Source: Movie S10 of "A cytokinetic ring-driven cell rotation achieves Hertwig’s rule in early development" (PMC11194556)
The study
The authors ask how dividing cells in early embryos come to be oriented relative to their long and short axes. They use C. elegans two-cell embryos, which sit inside an ellipsoid eggshell, and mouse zygotes, and test the roles of microtubule pulling forces and of the actomyosin cortex.

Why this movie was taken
It is a high time resolution recording of the cortex around division of the anterior cell (AB), next to the posterior cell (P1). The embryo carries endogenously labelled non-muscle myosin II (NMY-2::GFP), imaged by spinning-disc microscopy. Only the cortical surface is imaged, in the anteroposterior-dorsoventral plane. Contrast is inverted, so darker means more NMY-2. Top panel: NMY-2::GFP alone. Bottom panel: the same embryo and times with red arrows for the flow field measured by particle image velocimetry; no arrow scale is given. Cells are not labelled in the frames; AB is probably the larger cell on the left. Frames are 2 s apart; the clock runs from 00:00 to 00:46 (mm:ss). Scale bar 10 µm.

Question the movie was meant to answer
How do cortical myosin and the cortical surface behave over time in AB and P1, and how do movements in the two cells compare?

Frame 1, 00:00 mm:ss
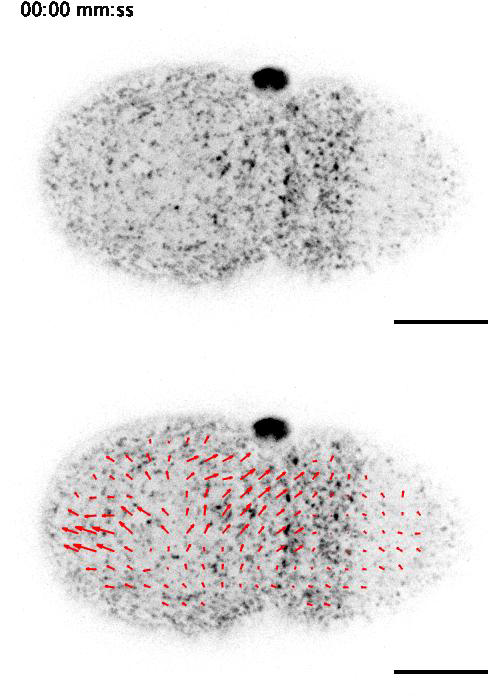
This is a two-cell *C. elegans* embryo in its eggshell: AB, probably the larger cell, abuts the smaller P1. Beneath each membrane, NMY-2 motors pull on actin, and differences in tension can drag the cortex as a flow. Astral microtubules also connect the spindle to the cortex, so force-generators there can turn it. In normal embryos, AB divides roughly across the embryo's long axis and P1, slightly later, along it. AB cortex is also known to flow chirally around division. The recording asks whether AB's surface moves differently from P1's as AB divides.

At this moment AB shows no ingressed furrow; its NMY-2 sits in scattered puncta and short linear clusters rather than a contractile band. Its cortex is already moving, though: the measured flow diverges, running toward the anterior pole in front and obliquely toward P1 and the polar-body side behind. P1 has dense NMY-2 in its anterior half and little behind, fitting its known anterior–posterior polarity, yet its arrows are mostly short. Abundant myosin therefore does not by itself predict fast flow. Larger foci line the AB–P1 boundary, and the intense body there is probably a polar body. The spindle is unlabelled, so AB's exact mitotic stage remains uncertain.

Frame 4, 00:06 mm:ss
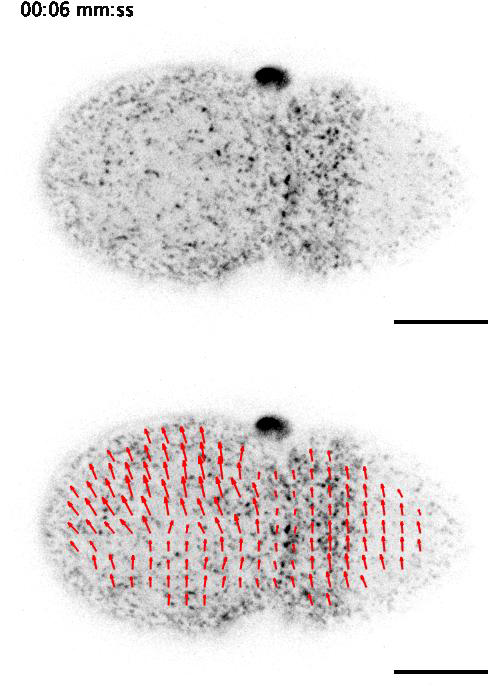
AB's cortex has not kept the diverging flow of the first frame. Within 6 s it passes through a patchy, partly reversed pattern and then settles into a shared sweep toward the polar-body side, with an anterior tilt at the front. The opening pattern was therefore a brief fluctuation, and P1's sluggishness was too: its surface now moves the same way, with arrows nearly as long as AB's, while the strip at their contact moves less.

Opposing chiral flow would send AB's two halves in opposite directions, but here they largely agree. This looks more like each surface turning about the embryo's long axis, or the whole embryo rolling in its eggshell. The polar body's slight shift outward and changed profile fit a small roll, so shared motion is not yet evidence of an AB-specific force. NMY-2 in AB remains in scattered foci and P1's anterior enrichment persists. With no furrow visible on this surface, a contractile band is not obviously driving the change.

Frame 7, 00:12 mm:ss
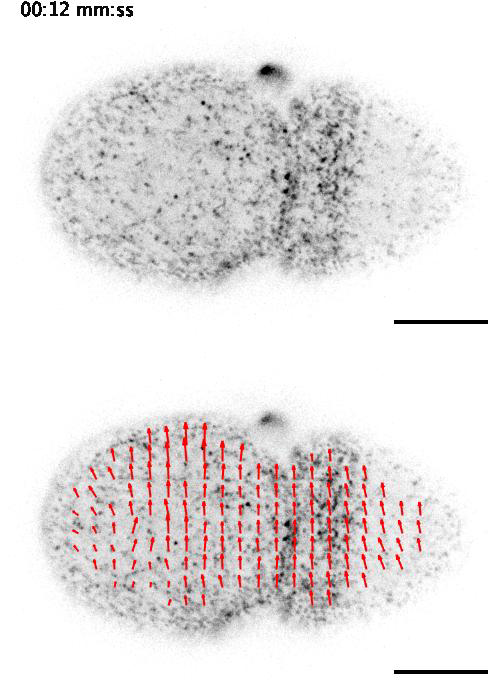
AB and P1 now turn together: over these 6 s both surfaces sweep toward the polar-body side, picking up to about 0.15 µm/s by 8 s and roughly holding that pace, so each travels only about 0.8 µm. The contact strip, which lagged before, has nearly caught up, so the two cells are not visibly shearing past each other. This speed is still within reach of an ordinary cortical flow, so speed alone does not separate a roll from flow. The presumed polar body shrinks and fades steadily, probably because it is carried out of the focal plane, which strengthens the case for a shared roll, since it is not part of either cell's cortex.

The roll does not explain everything: AB's surface moves about twice as fast near the polar-body edge as at the opposite edge, and its front lags its back, so some local cortical flow may be superimposed.

AB's NMY-2 shows fine linear elements, some running roughly along the long axis. Since AB's furrow normally forms in that direction, they could be an early sign of contractile alignment, but no band or ingression is visible. What generates the turning force, and in which cell, stays open.

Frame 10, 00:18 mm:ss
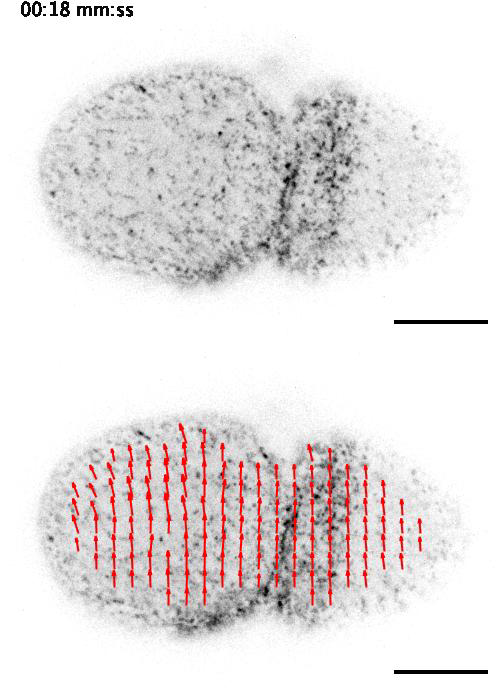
AB and P1 now turn faster and more uniformly toward the polar-body side: surface speed in both cells doubles, from about 0.15 to 0.33 µm/s, and each travels roughly 1.3 µm in these 6 s. AB's edge opposite the polar body, which had lagged, largely catches up, so the local flow I suggested there was probably mostly an uneven start to the turn. AB's middle, behind its front, moves about 15% faster than P1's, but the direction is shared; a cell of larger girth would show this at the same turning rate. The presumed polar body is nearly gone by 18 s, as expected if the roll carries it out of focus.

A dense NMY-2 zone grows at AB's trailing edge beside the contact. Since the surface moves inward from there, rotation is probably bringing enriched cortex into view, perhaps part of AB's assembling contractile ring, though local recruitment is also possible. The contact's foci now form a more continuous, oblique line, so the roll may be exposing a tilted contact, or the cells may be skewing slightly. AB's central cortex still has scattered NMY-2 and no furrow.

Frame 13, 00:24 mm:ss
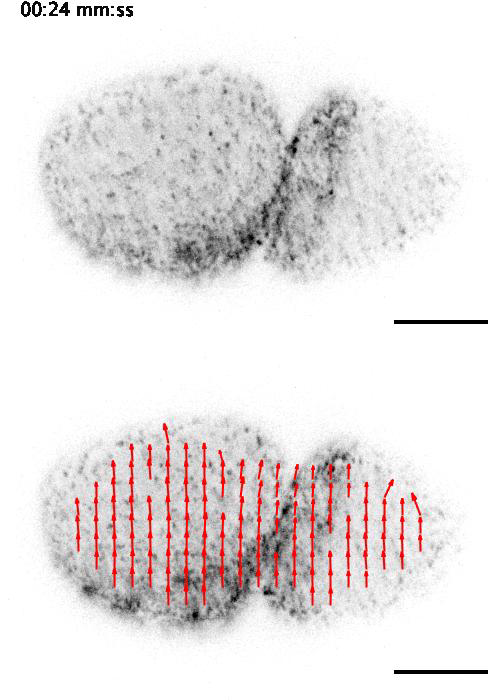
AB and P1 accelerate sharply together: over these 6 s surface speed triples from about 0.33 to 1 µm/s, and both surfaces travel 4–5 µm toward the polar-body side, with no pause. The contact strip speeds up with them, so this remains a shared turn rather than AB sliding past P1. AB's back half runs about 10–15% ahead of P1's middle. That could reflect AB's larger girth, or AB leading and P1 being pulled along.

AB's dense NMY-2 zone supports the roll: it moves from the trailing edge onto the visible face with the surface, so rotation is probably carrying it in, though recruitment may add to it. It now reaches from the contact well toward AB's anterior, roughly along the long axis, as expected of AB's assembling contractile ring, but no furrow is visible. P1's enrichment thins over its centre and persists toward the polar-body edge, suggesting that it is uneven around P1's circumference.

The contact tilts further, its trailing end shifting anteriorly. A roll would tilt a contact that is already oblique to the long axis, but AB and P1 may also be skewing within the eggshell.

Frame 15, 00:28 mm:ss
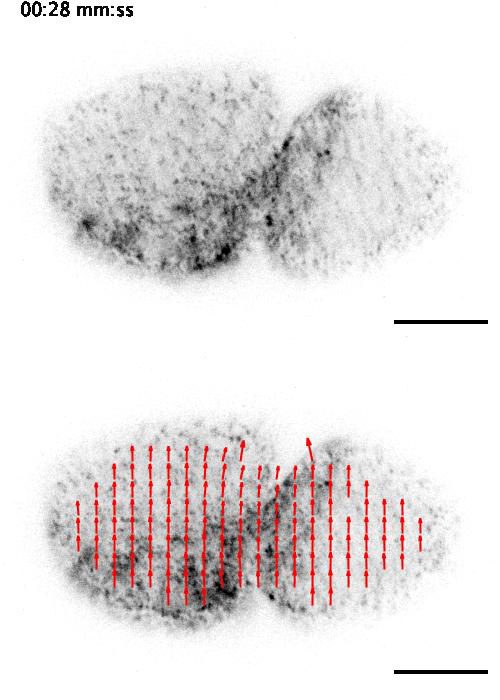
AB and P1 roll as nearly one body and reach the fastest pace so far, about 1.1 µm/s: a dense NMY-2 patch in AB and a pair of foci in P1 both travel about 4.4 µm in these 4 s. Cortical flows around division in early worm embryos typically run at several µm per minute, roughly a tenth of this speed (PMC7394549, PMC6803361). That gap, and the preserved arrangement of foci, favour whole cells turning over myosin sliding within the cortex.

The turn carries AB's myosin-rich zone toward mid-face while further clusters appear behind it, some well toward the anterior pole. AB's enrichment is therefore broad and patchy, along the long axis as a forming contractile ring would be, but not yet a tight band, and no furrow is visible in it.

The trailing-side cleft between the cells reaches further inward, and the contact remains oblique. Rotation could expose a cleft that was already tilted, though skewing of AB against P1 is still possible.

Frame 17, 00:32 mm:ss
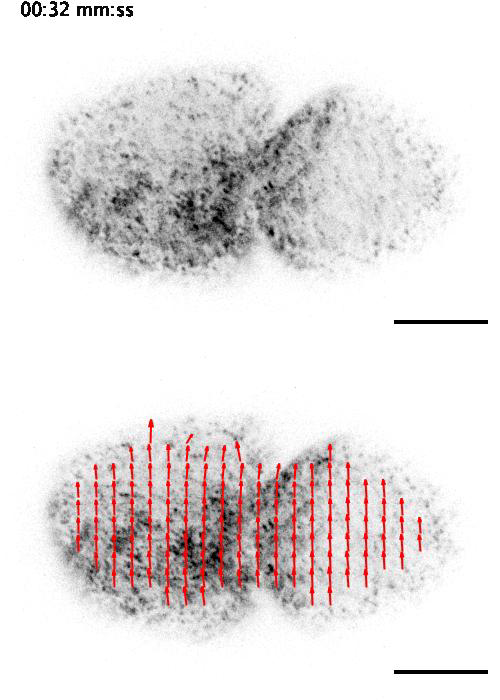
AB and P1 keep rolling toward the polar-body side but have begun to slow: AB's dense NMY-2 patches and P1's foci beside the contact each move about 3.6 µm in these 4 s, falling from roughly 1.0 to 0.8 µm/s. Both cells slow together, so they still turn as a unit with no visible slip at their contact.

The turn has brought AB's enriched cortex onto mid-face, and its far side is now coming into view. The densest patches run from the contact toward the anterior pole, with sparser cortex ahead and somewhat less dense, still speckled cortex behind. A zone with two flanks fits an equatorial myosin domain between the future daughters better than general enrichment, but it remains broad and unfurrowed.

The contact is now bent: still oblique on the leading side, but nearly transverse on the trailing side, where its end has shifted slightly posteriorly. Rotation of a curved contact is a likely explanation, though cell deformation could contribute.

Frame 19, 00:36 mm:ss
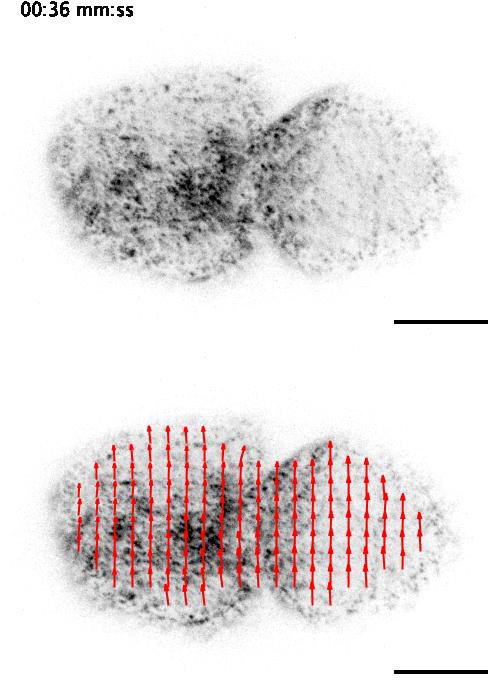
AB and P1 are still rolling together toward the polar-body side, but clearly more slowly: AB's densest NMY-2 patch and P1's foci beside the contact move only about 2.1–2.3 µm in these 4 s, ending near 0.45 µm/s, less than half the peak speed. The arrows stay long only because they appear to be drawn to each frame's own scale. Both cells are braked alike and no slip appears at their contact, as expected if they are mechanically coupled, whichever cell generates the torque.

AB's myosin-rich zone is now near mid-face, with sparser cortex on both flanks, including more of the cortex behind it. This strengthens the case for an equatorial domain, roughly 11 µm across, running from the contact toward the anterior pole. Followed patches of the zone also get denser as they move, so NMY-2 is probably still accumulating or being compacted there, beyond what rotation brings in, though their move out of the curved edge may add to this. Short linear NMY-2 elements lie roughly along that axis, which could reflect filament alignment in an assembling ring, but the zone remains patchy and unfurrowed. P1 keeps its enrichment beside the contact, with sparse myosin behind it, and shows no comparable zone of its own.

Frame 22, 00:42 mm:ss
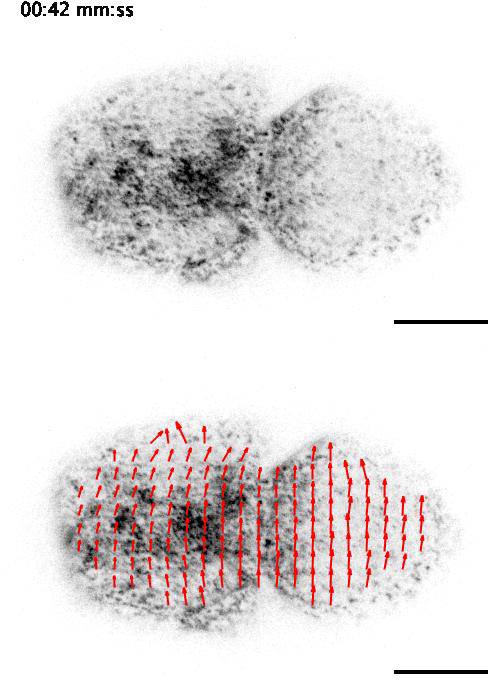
The shared roll is winding down. AB's dense NMY-2 patches move about 1.4 µm over these 6 s and P1's foci beside the contact about 1.6 µm, against roughly 1 µm/s at the peak.

As the roll fades, differences emerge. AB's front now moves more slowly than P1. AB's two flanks also gain opposite movements along the long axis: the polar-body side drifts toward the contact and the trailing side anteriorly, each at about 2–4 µm/min. Opposite drift on either side of the myosin-rich zone is what chiral counter-flow between AB's future halves would give, and the difference of about 6–7 µm/min resembles the roughly 7 µm/min reported for dividing AB cells (PMC7394549). It is still superimposed on a faster roll, so an uneven roll could contribute.

AB's zone becomes tighter, narrowing from about 11 to 9 µm, and slightly denser, as expected if the cortex is being compressed toward the equator, but no clear furrow appears. AB's anterior end becomes blunter and draws back slightly, perhaps as equatorial contraction begins. A small NMY-2-rich protrusion grows at AB's trailing edge, either a membrane fold or a structure rotating into view.

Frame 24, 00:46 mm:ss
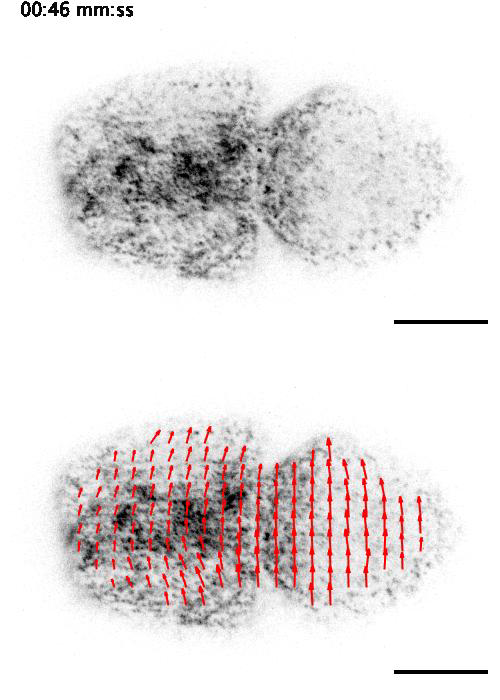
The shared roll has nearly stopped: over these 4 s AB's dense NMY-2 patches move only about 0.4 µm and P1's foci beside the contact about 0.7 µm. Both cells still creep toward the polar-body side at 0.1–0.15 µm/s, about the pace at which the turn began. P1 and the contact now move faster than AB, and AB's front is slowest at roughly half P1's speed, so AB is coming to rest before P1.

AB's own flow stands out because the roll is so slow, not because it grows: the polar-body flank still drifts toward the contact and the trailing flank anteriorly, but only at about 1–3 µm/min each, weaker than a few seconds earlier. Chiral counter-flow driven by actomyosin torque remains a good explanation, although AB's uneven stopping could contribute. AB's zone holds its place at mid-face, about 9 µm across, with fine linear NMY-2 elements roughly along the long axis but no clear furrow.

AB's trailing protrusion broadens and merges with neighbouring cortex, favouring a fold or curved edge over a separate structure. The movie thus shows mainly coupled AB–P1 rotation before visible AB ingression; it does not identify which cell generates the torque.

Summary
NMY-2 motors tension cortical actin and can make it flow, while astral microtubules can turn spindles by pulling on the cortex. AB's surface flow diverges at 00:00 at 3–6 µm/min while P1 moves little, but by 00:06 both surfaces move toward the probable polar body's side. From then on they roll almost as one body about the long axis: slowly at first (0.15 µm/s), accelerating sharply from about 00:16, peaking near 1.1 µm/s at 00:24–00:28, roughly ten times faster than typical worm cortical flows, and slowing to 0.1–0.15 µm/s by 00:46. Both surfaces travel about 19 µm, on the order of a quarter turn. The polar body disappears early, probably carried out of focus. The roll brings an NMY-2-rich zone from AB's trailing edge onto mid-face, running from the contact toward the anterior pole with sparser flanks. There it narrows from about 11 to 9 µm and grows somewhat denser, so it fits an equatorial domain that is still compacting, but it never shows a clear furrow. As the roll fades, AB's flanks drift oppositely along the long axis, most clearly at 00:38–00:42, consistent with weak chiral counter-flow.

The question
The movie answers this well for motion. AB and P1 move together in direction, timing and total distance, without visible slip at the contact. The differences are small: AB flows first while P1 barely moves (00:00), AB's back runs about 10–15% ahead of P1 as the roll speeds up (00:16–00:24), and AB lags as it stops (from 00:36), when its flanks also tilt while P1's surface stays aligned. Myosin differs too: AB carries a long-axis zone, whereas P1's enrichment lies beside the contact. The arrows appear to be rescaled in each frame, so their lengths do not show these changes in speed. Surface imaging of one embryo cannot show which cell drives the roll, whether myosin or microtubules power it, or whether the spindle turns. Companion recordings help: AB's spindle turns from the short toward the long axis within about a minute in a control (Movie S4), and within about 40 s in an embryo with LIN-5 inactivated by light (opto-lin-5), but not when myosin is disabled as well (Movie S9). A myosin-dependent turn of AB, like the roll seen here, is therefore plausible.

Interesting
First, P1 seems to be carried along with AB, which could mean that adhesion at the contact transmits torque. AB leading the acceleration and stopping first fits AB as the driver, but its larger girth accounts for some of its early lead. I am confident of the shared motion, but not of its source. Ablating cortex in one cell, or weakening E-cadherin (HMR-1), should reveal whether the cells uncouple.

Second, the roll stops as AB's myosin zone reaches mid-face, where the division axis would lie in the image plane. If the embryo is flattened, this would bring that axis toward AB's longer dimension; eggshell constraint might favour it, or the torque may simply end. Confidence is low to moderate. Imaging many embryos with and without eggshells, with labelled spindles, would test whether the stopping angle is consistent.

Third, the cleft between AB and P1 deepens: the junction's visible span falls from about 23 to 18 µm, mostly between 00:20 and 00:32, and AB's anterior end blunts later. Rising cortical tension could round the cells and shrink their contact, but because most of the change coincides with the fast roll, a turning, non-circular contact could look similar; confidence is moderate to low. Membrane-labelled volume imaging would measure contact area, and laser cuts the tension.

